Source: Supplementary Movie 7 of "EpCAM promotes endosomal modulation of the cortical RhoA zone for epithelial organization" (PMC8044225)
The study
The authors work with isolated human intestinal epithelial Caco2 cells plated on collagen. They deplete EpCAM, a transmembrane protein of epithelial cells, with a stable shRNA, and study actin organisation, contractility, cell shape and RhoA signalling in single cells.

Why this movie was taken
It is the EpCAM-knockdown (shEPCAM) member of a set; companion movies show control cells (shNT) and knockdown cells given shRNA-resistant EpCAM. The cell expresses AHPH-mCherry, a location biosensor derived from the C-terminal end of anillin that binds GTP-loaded (active) RhoA; it is shown in grey, brighter where more probe is present. No other marker is shown, so the cell outline, nucleus and actin are not labelled. Single panel, live spinning-disc imaging, one frame every 5 s for 2 min (25 frames); the printed clock runs from 00:00 to 02:00 (min:s). Scale bar 10 µm.

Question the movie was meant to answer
Where is the active-RhoA probe in a cell lacking EpCAM, and how, if at all, does its signal move or change over two minutes?

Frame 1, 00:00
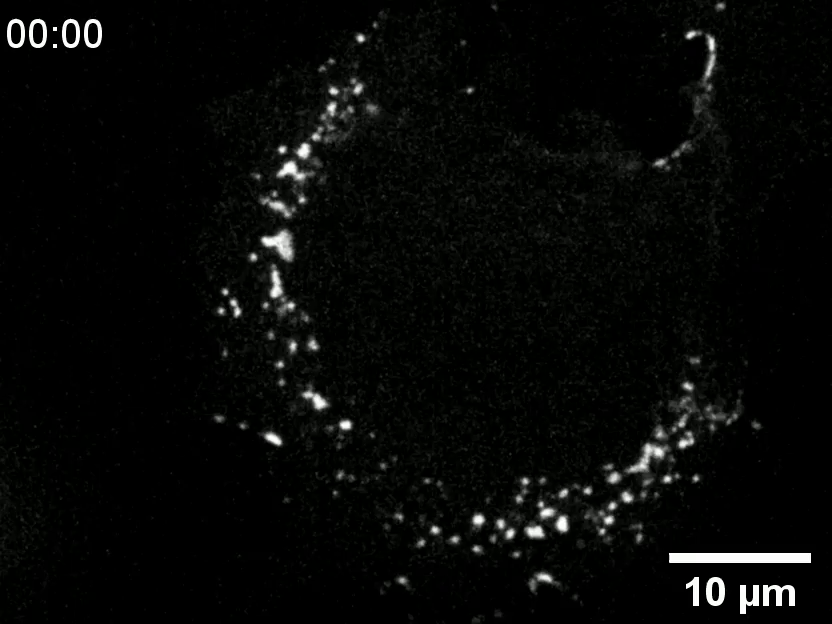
RhoA works as a switch. Exchange factors load it with GTP at membranes, where it drives actin assembly through formins and myosin II contraction through ROCK, and GAPs then switch it off. Contractility therefore depends on where active RhoA sits and how quickly it turns over or is moved, including, in other cells, by membrane trafficking. AHPH-mCherry, which carries anillin's RhoA-binding region, gathers where RhoA-GTP is available. Here it is expressed in a single Caco2 cell depleted of EpCAM, and the movie tests whether the active-RhoA pool stays put or redistributes over two minutes.

At the start, the probe is concentrated in discrete foci rather than a continuous cortical band. Many puncta, mostly a micrometre or less across, and a few clumps of about 2 µm form two broad belts that curve around a dim central region some 25-30 µm wide. A few foci and faint haze lie outside the belts, so the belts probably sit inside the cell margin, although no membrane marker confirms this. Elsewhere the probe traces a thin curved line, probably a concave stretch of cortex. The foci could be vesicles such as endosomes, cortical patches or probe aggregates; one frame cannot separate these, but their movement may help.

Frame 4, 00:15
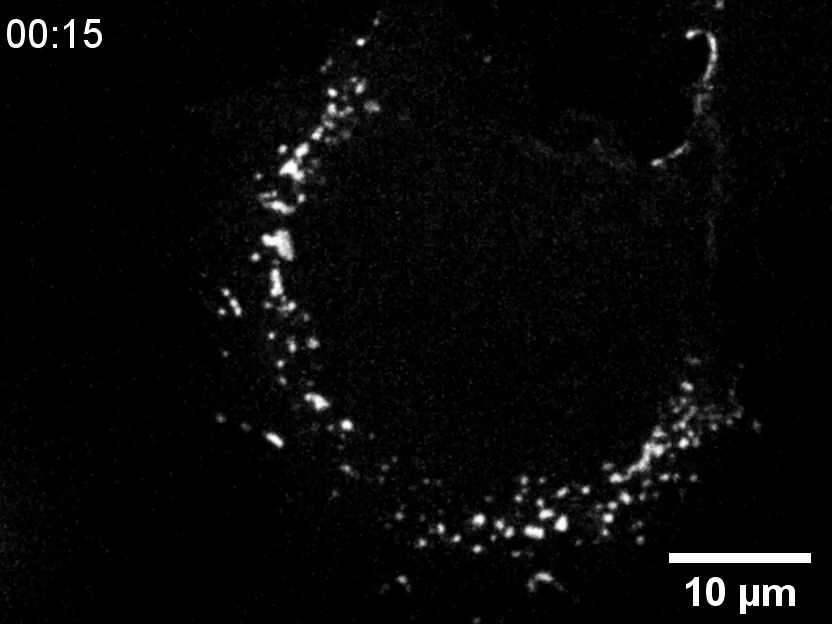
The active-RhoA pool mostly stays in place over these 15 s. The large clumps keep their shape and position, and most puncta in both belts can be matched one for one, shifting by no more than a fraction of a micrometre. If these foci do report RhoA-GTP, their sites persist longer than the 5 s sampling. A steady focus could still exchange RhoA and probe molecules continuously, so stability of the site does not mean slow GTP cycling.

One faint, isolated focus outside the belts behaves differently: it advances in successive steps away from the dim centre, covering about 2.5 µm (roughly 0.15-0.2 µm/s) and dimming as it goes. That favours a moving vesicle for this focus, perhaps carried along a cytoskeletal track, though a drifting surface structure is possible. The stationary majority could be tethered or confined endosomes, cortical patches or aggregates. The thin curved line also persists, with only slight changes along its length.

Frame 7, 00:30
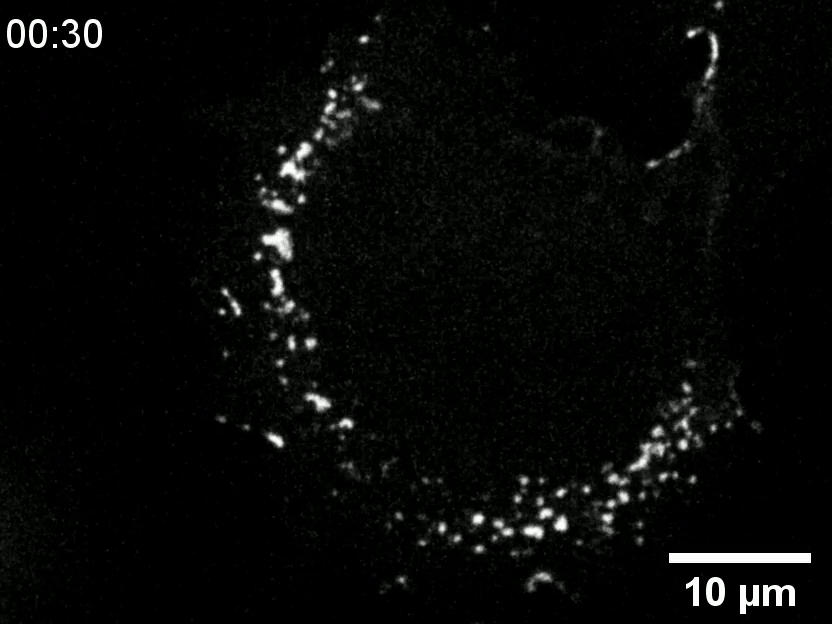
The cell keeps most of its active-RhoA probe at the same sites through 30 s. The large clumps retain their outlines and the neighbouring puncta their spacing, so no coherent flow carries the belts inward or along their curve; even a drift of 0.05 µm/s would have moved them about 1.5 µm since the start. This favours tethered or confined compartments, stable patches or aggregates for the main foci. In other cells, cortical RhoA pulses rise and fall over tens of seconds, but the main foci show no such cycle so far, although display saturation could hide modest changes in the brightest clumps.

The isolated travelling focus is the exception: it keeps going in nearly the same direction, brisk at first and then slowing to about 0.1 µm/s, and is now about 4.6 µm from its start. So long and directed a run strengthens the case for a vesicle on a cytoskeletal track.

Other remodelling is in fainter material. At the far end of the belt opposite the largest clump, a fine network of probe near the margin loses roughly a fifth of its signal while the bright belts do not dim, so RhoA-GTP may be falling there or the membrane leaving focus. A dim focus between the belts becomes more diffuse. Near the thin curved line, faint signal now outlines a loop 3-4 µm across that juts from the edge, possibly a small membrane fold or protrusion.

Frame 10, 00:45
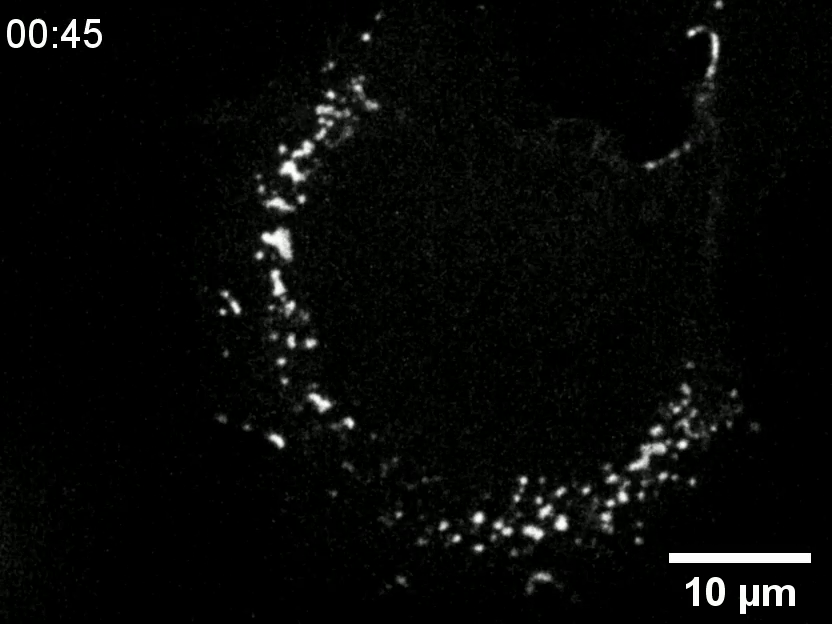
The cell still holds its main active-RhoA probe at fixed sites. After 45 s the large clumps and most puncta in both belts keep their places, with no sign of flow or of a shared rise and fall. Persistence this long makes short-lived cortical pulses an unlikely source of the main foci, but does not separate tethered endosomes from stable patches or probe aggregates.

The one travelling focus keeps moving at about 0.1 µm/s and dims again. It is now about 6 µm from its start and has nearly reached the edge of the imaged area, so its destination will not be seen. A sustained run at this speed fits transport along a track, and shows that such transport still occurs in this EpCAM-depleted cell.

Local rearrangement continues in the crowded upper end of the belt with the largest clump, where a few small puncta shift by about half a micrometre and regroup while neighbouring clumps stay still. This looks more like confined jostling of small compartments than transport, although small patches could also split or merge.

The faint loop beside the concave line loses its closed outline over about 10 s, leaving a weaker arc. Such brevity fits a membrane fold or ruffle flattening, or leaving the focal plane, and probably reflects membrane shape more than a burst of RhoA activity.

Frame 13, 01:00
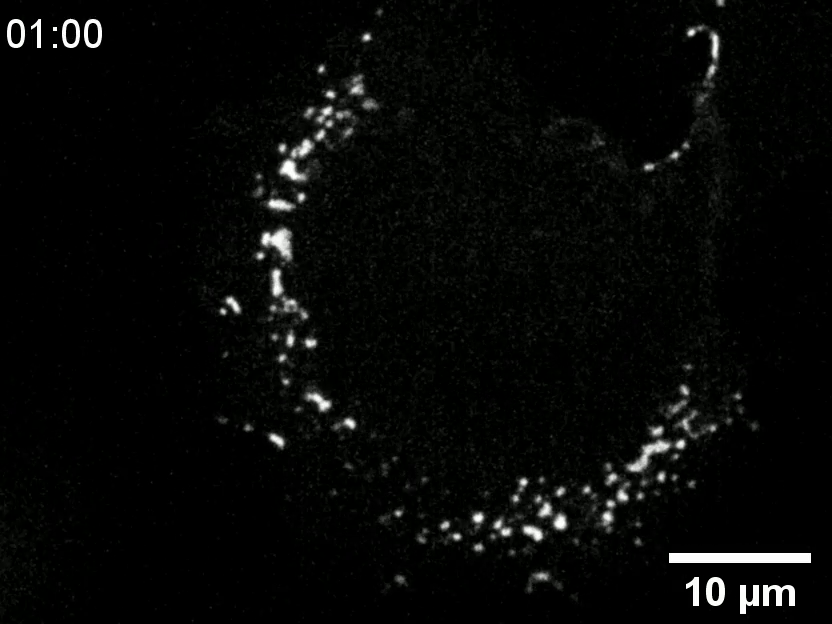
The cell keeps most of its active-RhoA probe at fixed sites through one minute, but small foci in the crowded end of one belt continue to rearrange. There, a compact cluster loosens stepwise into separate puncta, one of which moves almost 1 µm outward, away from the dim centre, over 15 s (about 0.06 µm/s), while the large clumps a few micrometres away keep their places. Because one focus leaves its neighbours behind, the belt is not flowing or contracting as a unit. Confined, independently moving vesicles would explain this, although a patch could also break up.

Below an elongated clump in the same belt, puncta now resemble a ring roughly 1 µm across, and a fainter loop lies near the loosening cluster. The probe may be coating the rim of enlarged vesicles, which would favour a membrane compartment over solid aggregates for these foci. However, closely packed puncta can mimic a ring at this resolution, and no endosome marker is present to decide.

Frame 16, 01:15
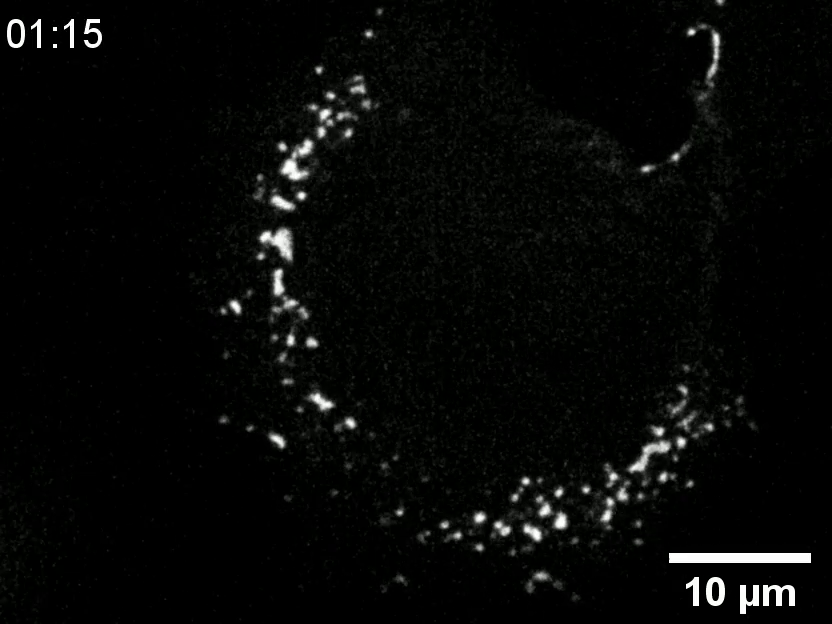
The cell keeps its main active-RhoA sites through 75 s, but some of them change shape in place. In the belt shown rearranging earlier, a rod-like clump nearly 2 µm long pivots by roughly 15-20° with little displacement, and a neighbouring clump resolves into a hook beside a dim, rounded patch. Pivoting without travel suggests a body, or a row of joined foci, held loosely and nudged by surrounding cytoplasm or cytoskeleton. The hook could be probe on part of a vesicle's rim, though closely packed puncta would look similar.

The 1-µm ring noted below the other elongated clump does not hold: within about 10 s it closes up into a single elongated focus. With two flanking foci that were already there, this now reads as an arch about 2 µm wide. A vesicle collapsing or tilting would look like this, and so would a few puncta drawing together, so the ring is weak evidence for an enlarged vesicle.

Beside the concave line, the irregular trace merges into a smooth shoulder of haze along the edge. Summed probe signal there does not fall, so the protrusion has probably been taken into the spreading edge rather than lost from focus. The line itself persists.

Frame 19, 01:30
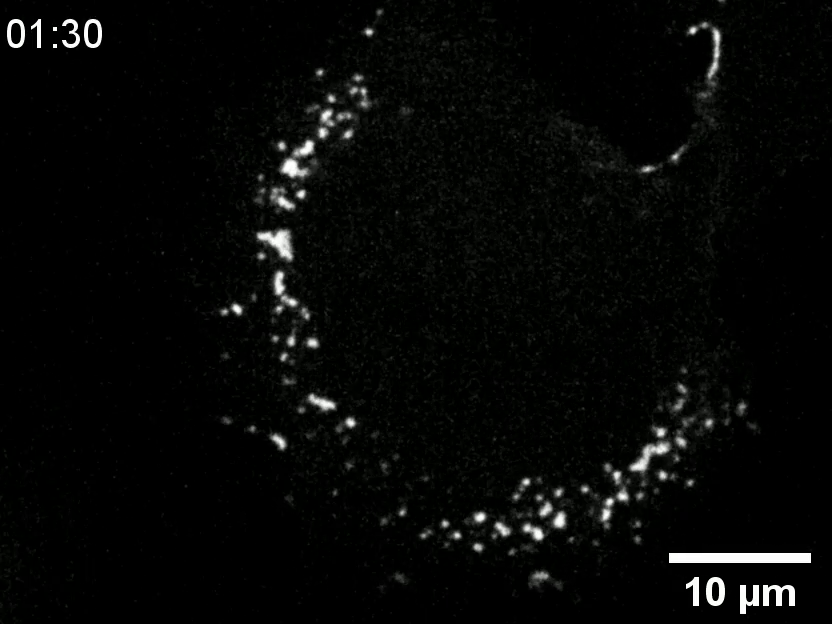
The cell keeps active-RhoA probe at the same belt sites through 90 s, but one of them partly comes apart in place. The rod-like clump that pivoted earlier first bends as an arm forms at its outer end, making a short arc. By 01:30 that arm has broken into dimmer puncta, leaving a bright segment of about 1 µm. Bending before breaking up is hard to reconcile with a rigid aggregate and better fits a deformable membrane, perhaps tubular, or a string of loosely joined small foci. The local dimming could reflect less RhoA-GTP or membrane tilting out of focus.

Just along the belt, a side lobe of the largest clump merges into a straighter arm while its main body stays still, so splitting and joining occur within a few micrometres. The neighbouring hook and its dim patch persist. The belts still show no collective flow, and the concave line holds its position, so redistribution remains local.

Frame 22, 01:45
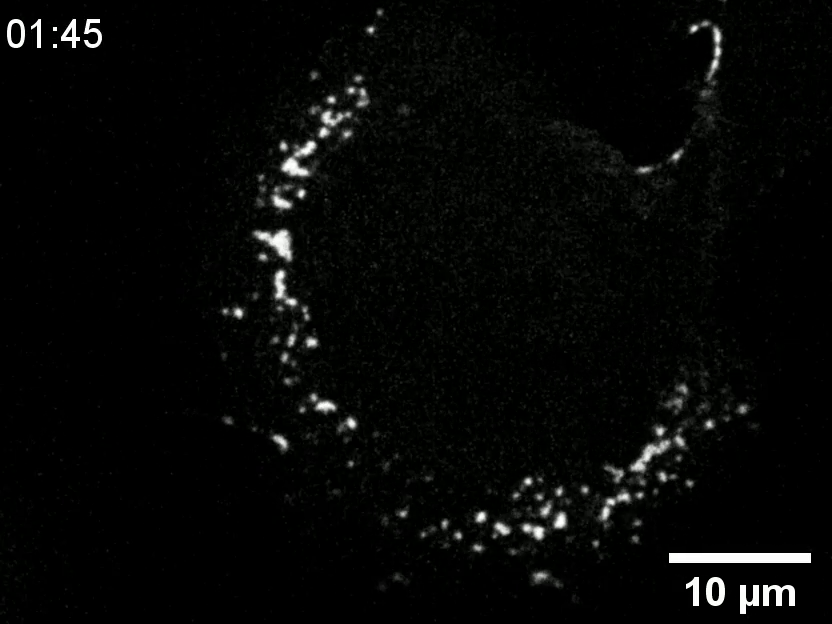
The cell still holds its active-RhoA probe at the same belt sites at 105 s, and remodelling stays within about a micrometre of them. In the belt carrying the largest clump, an elongated focus near the gap between the belts narrows at its outer end. By 01:40 a small punctum stands apart there, still separate 5 s later, while the main body barely moves. Farther along, a punctum that already carried a faint tail, about 1 µm long, keeps it; a tail that outlasts several frames is more likely a short tubule or a row of small foci than a focus in transit. In the opposite belt, a stepped clump straightens and nearby foci line up into a row. Stretching and separation in place fit tethered, deformable membranes, perhaps tubulating endosomes, although neighbouring foci shifting independently would look similar.

The largest clump keeps its straighter arm, so that change was more than flicker. The cortex-like line holds its curve, with only uneven beading along it. The probe's large-scale distribution therefore remains stable even as individual sites change shape.

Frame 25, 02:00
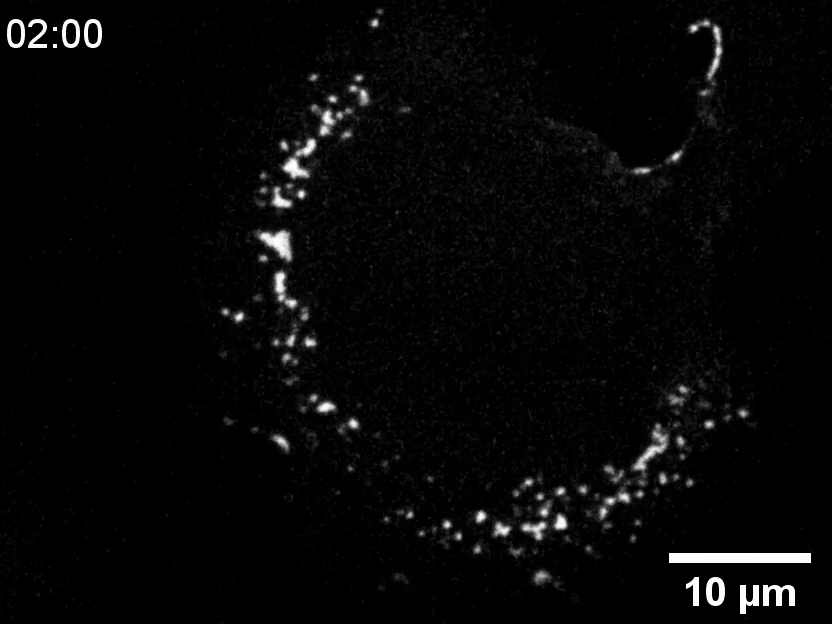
The cell ends the movie with its active-RhoA probe still held at peripheral belt sites, while individual foci keep remodelling. In the belt opposite the largest clump, a punctum beside the elongated row joins its outer end by 01:50, making a bent rod about 3.5 µm long that persists to 02:00. Nearby, two stepped foci link into a short bar that grows a side arm, so that by 02:00 the joined body is branched. Such joining and branching fits docking or fusion of tethered vesicles or tubules, although foci packed below the resolution limit could look the same.

Across two minutes, the belts neither flow nor pulse together, and only one faint focus clearly travelled far. The thin line keeps its form but its arc slowly opens: its arm and lowest point lie about 0.35 µm, and its top about 0.7 µm, farther from the gap it borders than at the start. The cell edge there is therefore remodelling slowly while the belts stay put.

If the foci are RhoA-bearing endosomes, they probably exchange material locally, with little long-range delivery of RhoA to the cortex in this cell. Impaired trafficking after EpCAM loss is one possible cause, but this movie alone cannot test it. The probe's stability alone cannot reveal how fast RhoA cycles.

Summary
RhoA drives actin assembly and myosin II contraction where it is GTP-loaded, so a cell's contractility depends on where active RhoA sits and how it is turned over or relocated. In this EpCAM-depleted Caco2 cell, the active-RhoA probe sits mainly in two belts of foci around a dim centre, with a thin line along what is probably a concave edge (00:00). Most sites persist to 02:00, and a tracked focus typically shifts by only about 0.16 µm in 30 s. The belts neither flow nor pulse together, which argues against short-lived cortical pulses as the main source.

Individual foci do remodel within a micrometre or so. A cluster loosens by 01:00, a rod-like clump pivots by 01:15 and partly breaks up by 01:30, and a bent rod and a branched body form in the opposite belt by 01:50-02:00. Bending, splitting and joining fit tethered, deformable membranes better than rigid aggregates. Clear travel is rare: one faint focus ran about 6 µm in the first 45 s, at 0.1-0.25 µm/s, before reaching the edge of the picture.

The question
Partly answered. The probe is in discrete foci in two belts, in a few outlying foci and along a cortex-like line. Comparing 00:00, 01:00 and 02:00 shows that this layout lasts two minutes, with local reshaping but no large-scale redistribution or synchronous change. Fainter material changes more: a fine network at the far end of the lower belt loses about a third of its signal by 00:35, and outlying foci beyond that belt lose more than half by the end, while the belts lose little.

The companion movies help but do not settle the cause. In the matching control and rescued cells, foci are also scattered through the cell interior and move more: about 0.4 µm in 30 s, with 11-15% moving over 1 µm, against under 1% here. Yet in the pair that also carries the recycling-endosome protein EHD1, foci of the control and knockdown cells move equally (about 0.5 µm in 30 s), so this cell's stillness may not be typical. In that knockdown cell, about a quarter of probe foci lie at an EHD1 focus, against 6-7% expected by chance. Some foci are therefore probably endosomal, unless signal leaks between channels, but most are unassigned. Single cells cannot show that EpCAM loss causes the pattern, and no movie here measures RhoA cycling or excludes some aggregation.

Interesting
The edge around the concave line reshapes. The line's arc opens by 0.35-0.7 µm and its lower end lengthens by about 1.5 µm, with a bead sliding about 1.3 µm along it (compare 00:00 and 02:00). Meanwhile the neighbouring edge fills in where a looped protrusion stood at 00:30, so the gap as a whole does not grow. Active RhoA could mark the tensed, retracting part. The shape change is clear; the mechanism is a guess. Imaging membrane and myosin II, then cutting the edge by laser, would test it.

A row of puncta outside the first belt looks line-like at 00:30, then condenses into two foci by 01:30. This could be a tubule shortening or vesicles joining, or a surface fold turning. Confidence is moderate for the shape change, low for its cause. Endosome and membrane markers with fast 3D imaging would discriminate.

Two foci beyond the upper end of that belt move outward in the same direction, one by about 1.0 µm, mostly before 01:00, the other by about 1.4 µm, mostly after. This may be slow transport or a moving cell margin. Confidence is moderate. Co-imaging microtubules and membrane, with nocodazole treatment, would help.

